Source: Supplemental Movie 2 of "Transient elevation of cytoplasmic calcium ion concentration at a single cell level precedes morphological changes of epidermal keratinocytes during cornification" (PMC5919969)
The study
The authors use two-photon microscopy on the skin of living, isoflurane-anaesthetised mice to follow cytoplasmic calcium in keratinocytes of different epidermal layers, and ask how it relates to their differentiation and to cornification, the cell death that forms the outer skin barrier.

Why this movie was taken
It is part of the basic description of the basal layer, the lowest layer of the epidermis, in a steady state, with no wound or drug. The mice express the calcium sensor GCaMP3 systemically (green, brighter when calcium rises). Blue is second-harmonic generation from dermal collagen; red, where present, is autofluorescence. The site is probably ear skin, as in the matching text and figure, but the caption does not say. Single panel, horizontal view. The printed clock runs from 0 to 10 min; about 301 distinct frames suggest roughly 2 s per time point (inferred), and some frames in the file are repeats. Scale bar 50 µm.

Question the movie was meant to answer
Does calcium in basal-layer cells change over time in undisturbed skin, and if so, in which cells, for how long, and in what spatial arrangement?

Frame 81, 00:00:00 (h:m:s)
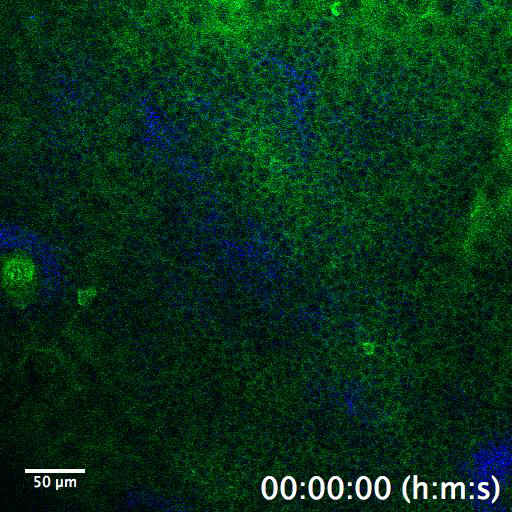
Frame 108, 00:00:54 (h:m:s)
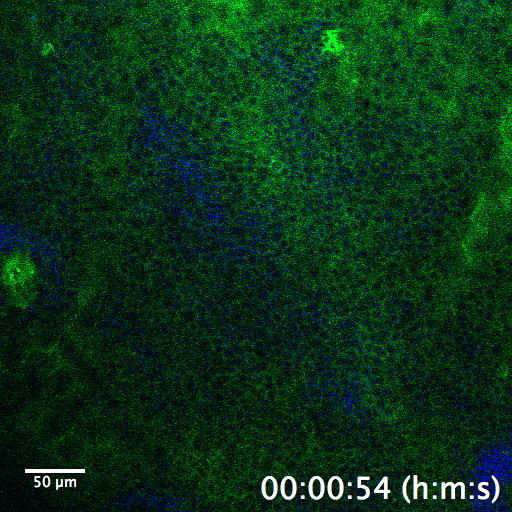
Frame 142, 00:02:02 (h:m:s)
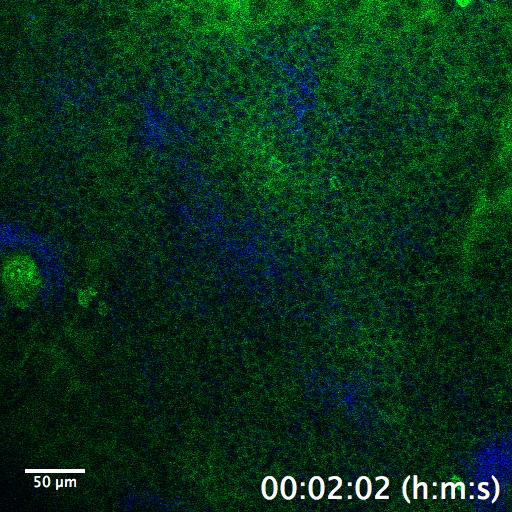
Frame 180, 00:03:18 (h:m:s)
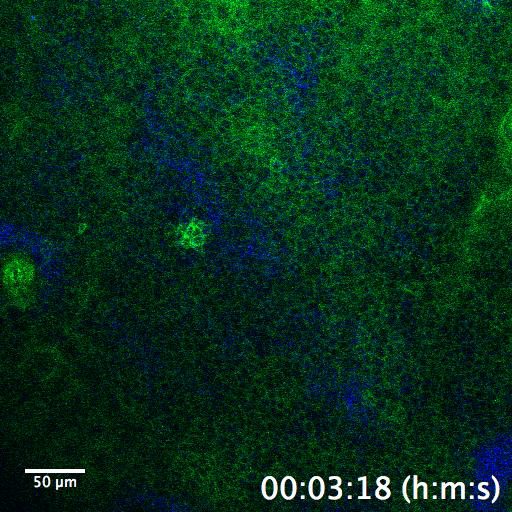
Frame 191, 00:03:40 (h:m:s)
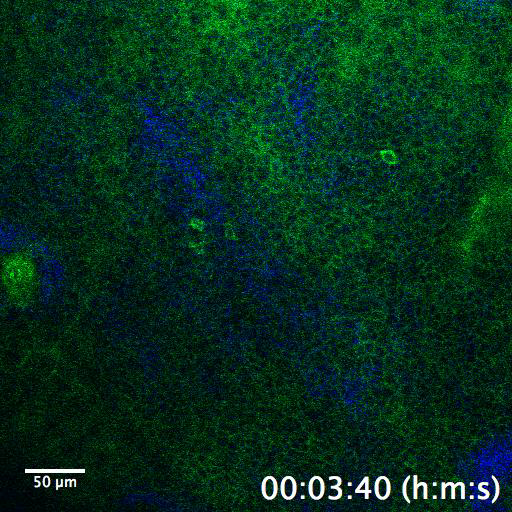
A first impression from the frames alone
One perifollicular cell shows slow, nearly regular calcium rises of about a minute. The angular cell is raised around 0:00, 2:20, 5:00 (weakly) and 7:40, so peaks are roughly 2.3-2.7 min apart, each rising and falling over tens of seconds. Most other single cells finish in 2-20 s. Near-regular timing suggests an intrinsic slow oscillator rather than random release, and another rise would be expected only after the movie ends. Its angular shape and systemic GCaMP3 leave open a Langerhans or other immune cell, or a specialised follicle-mouth keratinocyte (inference).

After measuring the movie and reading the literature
Slow, repeating calcium pulses near two hair follicles
In undisturbed mouse ear skin, one angular cell about 60 µm from a hair follicle lights up with calcium four times in ten minutes for about 50 seconds each time, and a few sites at this follicle and one of five in another movie also pulse slowly, but only one of them is clearly regular.

What was not, or could not be, shown comes first. No recording is longer than ten minutes and no cell marker is present, so neither a lasting rhythm nor a cell type can be tested. The nominated cell offers three intervals; chance with a recovery time gives timing this even in 9-33% of simulations.

The observation itself holds. An angular cell about 60 µm from the follicle centre brightens four times, peaking at 0:14, 2:16, about 4:50 and 7:42, each rise lasting about 50 s, the third weak. The outline is fixed, drift is at most 0.1 px, and collagen signal and whole-field green do not follow the trace.

Slow pulses are not special to follicles: 57 of 64 sites with at least one, and 3 of 6 with three or more, lie far away in this movie. The strongest far case is a cluster of several cells with short, irregular pulses, unlike the nominated cell. Both sites with four or more slow peaks over a cell-sized area were near the follicle: this cell and the follicle edge. The edge looks regular by hand (62-94 s) but less so in the automatic scan (CV 0.37).

In Movie 1 all three slow repeating sites lie at one of five follicles. One pulses at 86-102 s (CV 0.065); the second is looser and out of step; the third has only two full peaks. Different phases in one plane exclude focus and breathing. Movie 5 repeats belong to its waves. Paw skin has none, and 6-s sampling is not the reason, though it is quieter altogether. So repeated slow pulses occur at 2 of 6 follicles outside the wave movie, and clear regularity in one site.

The cell is weakly tied to its follicle edge: r=0.31, surrogate P=0.02-0.04, and all three observable onsets fall at the same edge phase, but a best-lag test gave P=0.11. This was found after the fact. It favours timing shared with the follicle over a private clock, as does the published wave interval of 139.8 ± 13.3 s, although no spreading wave accompanies the rises. Mechanism is untested.

The paper reports repeating cells, a few long spikes and follicle-centred waves, but no such traces. PMC10140546 shows repeated spiking of single basal cells and a silent spinous layer; what remains new is measured slow pulse trains at follicles. If the nominated cell is suprabasal, as its place on a large-cell boundary suggests (inference), its activity would be unusual.

Verdict: observation confirmed; intrinsic regular oscillator not established for this cell, partly supported by one regular cell elsewhere.

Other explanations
(1) Follicle-linked timing, including the same process as the published follicle-centred waves (139.8 ± 13.3 s apart): 35%. For: mean interval 149 s; link to edge phase; cells between it and the follicle flash at 7:45, a neighbour at 2:00 and 3:00. Against: no spreading wave with any rise; best-lag test not significant. (2) Chance repetition with a recovery time: 35% for the nominated cell. For: 3 intervals, unequal amplitudes, 9-33%. Against: edge-phase link, one clearly regular cell in Movie 1. (3) Identity: suprabasal keratinocyte at a tilted section edge, about 40%. For: on a line continuous with the large-cell lattice labelled spinous-granular, filled. Against: no spinous calcium activity in PMC10140546; granular rises last about 40 min. (4) Identity: Langerhans, T cell, melanocyte or nerve-associated, about 25%. For: angular, systemic sensor. Against: no dendrites or movement seen; no marker. (5) Ordinary repeating basal cluster: 5%. A control 308 µm away repeats 6 times but with 10-16 s pulses, different cells and 28-148 s intervals, unlike this cell. (6) Drift, focus, laser: under 3%.

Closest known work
PMC5919969 (source, opened): same data; repeated and occasionally long single-cell spikes, follicle-centred waves at a similar interval. Left as new: measured slow pulse trains of single sites at follicles, with intervals. PMC10140546 (opened, passages): GCaMP6s mouse basal layer, 30 min at 2 s; a single cell and a 3-cell cluster spiking repeatedly, longer single-cell spikes after Cx43 loss, silent spinous layer, tissue-level quasi-periodicity; in the passages read follicles are landmarks only. This is the nearest known result, and repeated spiking as such is not new. PMC4337632 and PMC7395546 (not opened, title and opening only): ERK bursts or pulses, a different signal. 8 further searches found nothing closer.

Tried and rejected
Drift, focus, brightness: rejected. Movie 1 pixels stepping at 5:30-6:00: tissue shift. Movie 1 spot x127, y190 (3 peaks) did not reappear with slightly different smoothing: dropped. Movie 1 third site (x442, y240) has only two full peaks (180, 392 s); the third is the end of the record, so its 'period' is one interval. Second site: CV 0.25 by scan, about 0.2 by hand region. Far main-movie site x366, y392 scored 4 peaks with CV 0.10 in the scan, against follicle exclusivity; by trace it is a multi-cell cluster with 10-16 s pulses and irregular intervals. First event detector missed the cell because its activity inflated the noise estimate. Sampling control: at 6 s the nominated cell and all 3 Movie 1 sites are still found, so Movie 4's zero is not due to sampling; its single-pulse rate is low too (3 sites). A naive circular-shift test gave P≈0 for the edge link; the stricter surrogate result is the one used. Movie 3: untestable.

